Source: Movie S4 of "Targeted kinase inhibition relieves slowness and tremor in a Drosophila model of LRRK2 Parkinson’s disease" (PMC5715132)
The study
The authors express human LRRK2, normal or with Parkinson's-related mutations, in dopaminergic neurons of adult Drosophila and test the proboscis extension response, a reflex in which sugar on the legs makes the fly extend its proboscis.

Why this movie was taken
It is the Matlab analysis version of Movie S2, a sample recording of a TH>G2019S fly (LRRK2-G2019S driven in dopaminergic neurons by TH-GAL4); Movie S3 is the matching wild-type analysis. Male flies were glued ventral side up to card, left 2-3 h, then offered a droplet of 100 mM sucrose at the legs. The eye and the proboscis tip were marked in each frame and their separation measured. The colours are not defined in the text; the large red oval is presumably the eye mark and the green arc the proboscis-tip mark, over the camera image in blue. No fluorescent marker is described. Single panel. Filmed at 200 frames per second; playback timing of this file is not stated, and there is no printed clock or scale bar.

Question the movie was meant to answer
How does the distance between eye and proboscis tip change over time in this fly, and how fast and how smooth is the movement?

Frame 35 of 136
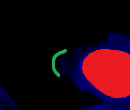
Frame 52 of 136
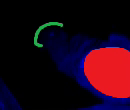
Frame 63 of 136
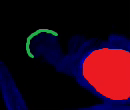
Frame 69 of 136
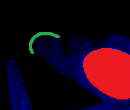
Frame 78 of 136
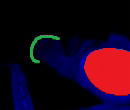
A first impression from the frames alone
Extension runs in two bouts separated by a long stall with the haustellar joint still bent. Seen: the proboscis launches quickly at about frame 32, reaches roughly two and a half times its resting distance by about frame 63, then hovers with the haustellum still angled on the rostrum. The two segments come nearly into line only at about frames 128-133. Known: rostrum and haustellum have separate muscles, although the rostrum protractor's motor neuron may also help extend the haustellum. Inference: this fly does not launch slowly. It fails to complete the haustellar stage, so slowness may come from an interrupted sequence and not from weak or slow muscle. One fly cannot tie this to G2019S.

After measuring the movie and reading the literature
Fly proboscis stalls part-way, then finishes
In one fly carrying a Parkinson's gene the proboscis goes about two-thirds of the way out, stays there bent for roughly a third of a second and then finishes as a foreleg sweeps past; the paper already plots this pause, and both segments of the proboscis stop, not just the outer one.

When a fly tastes sugar it swings out the base of its proboscis (rostrum) and straightens the outer segment (haustellum). The first reader said that this TH>G2019S fly starts quickly, stalls with the outer joint bent and finishes late.

The stall is real in the one mutant fly on film. Eye-to-tip distance rises from 41 to 80 pixels between frames 32 and 61, wanders between 72 and 82 until 119, then rises to 94: about 0.3 s at two-thirds of the travel. The unpainted recording shows the same and matches frame for frame. The joint was bent about 45-70 degrees in the hold and nearly straight by 130-132.

The proposed cause, an unfinished haustellar stage after a normal launch, fits less well. The rostrum also stops short: the notch at its joint stays at x=65-68 for frames 54-99 and later moves out to 47, and hand landmarks agree. Both segments therefore halt and both finish. Which restarts first is unresolved, because the two measurements disagree. Nor was the launch fast: its peak was about two-thirds to three-quarters that of the wild-type fly at every smoothing tried. That compares one fly with one fly and cannot implicate genotype.

The foreleg complicates matters. Its tip reaches the labellum around frames 101-112, when the haustellum turns and the distance bumps up, and it sweeps across at 121-125 as the second bout gets under way. It may have helped restart the movement, but the distance was already rising at 120 and much straightening follows after the leg leaves. No droplet is visible, unlike in the wild-type movie, so grooming or reaching is not excluded.

The single wild-type fly also holds, for about 0.14 s near 80 pixels, with the joint bent and the rostrum paused before both advance. Pausing is thus not confined to the mutant.

The source paper already prints the curve. A purple trace in Fig. 4aiii follows this movie's plateau, two sags and final rise. Some other mutant traces plateau, many do not, and some control and normal-LRRK2 traces pause more briefly. The text describes slowness, variability and tremor, not joints. Separate control of the segments is established elsewhere.

Verdict: a correct observation that the source already plots, with an interpretation that holds only in part. Seen: a two-segment pause in one event. Untested: its cause, its trigger and any link to G2019S. Joint angles from many flies of each genotype, with the legs held away, would settle it.

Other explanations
1. Selective failure of the haustellar stage (first reader; about 0.15). For: joint plainly bent; haustellum has its own extensor. Against: the rostrum is also short in the hold and advances about 18 px afterwards.
2. Foreleg contact, by touch, taste or pushing, triggers or aids the second bout (about 0.4 as a contributor, not exclusive). For: leg tip at the labellum around 101-112, when D bumps up and the haustellum turns; leg crosses at 121-125 as D rises from 80 to 86. Against: D had begun to rise by 120, and much straightening (128-132) follows after the leg has left. Contact in depth cannot be verified.
3. Another behaviour such as partial extension in grooming or reaching (about 0.15). For: PMC5315463 notes partial extension in grooming; no droplet visible here, unlike S1. Against: the authors filmed it as a first PER.
4. Ordinary variation in stalling (about 0.35). For: the 1 wild-type fly on film holds too, and several TH/+ and TH>hLRRK2 traces pause or reverse. Against: the longest traces and pauses are in TH>G2019S.
5. Marking artefact (below 0.03): stall visible in raw frames.

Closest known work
PMC5715132 (source, opened) is nearest: the same event as a distance curve in Fig 4aiii. Left as new: only that, in this one event, rostrum and haustellum both stop short, and that a foreleg sweep coincides with the restart.
PMC5315463 (opened, passages): wild-type sequence of rostrum lifting, haustellum extension, labella extension, spreading; steps act independently, and silencing GMR26A01 neurons blocks haustellum extension while the rostrum still lifts. Differs: no LRRK2, and no transient stall in the passages read.
PMC7316511 (opened, passages): mn4 extends the haustellum; silencing mn9 also abolishes haustellum extension, perhaps mechanically. Differs: silencing, not a pause.
PMC9882754 (abstract only): labellar mechanosensory neurons feed onto the extension circuit; relevant to the leg rival.
Eight searches returned no separate report of joint-level PER kinematics in LRRK2 flies.

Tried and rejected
Claim that the second bout runs rostrum first, then haustellum: rejected, the two measures disagree. Automatic haustellum angle in the wild-type movie: unusable (26-57 deg, jumping between frames) because the leg lies along the segment, so its bend rests on hand landmarks alone. Automatic tracking skipped at frames 121-125, where the leg crosses. Duplicated frames, splicing and raw/painted mismatch: not found. Absolute D is not comparable between flies because the wild-type eye is cropped; speeds were also scaled to travel.

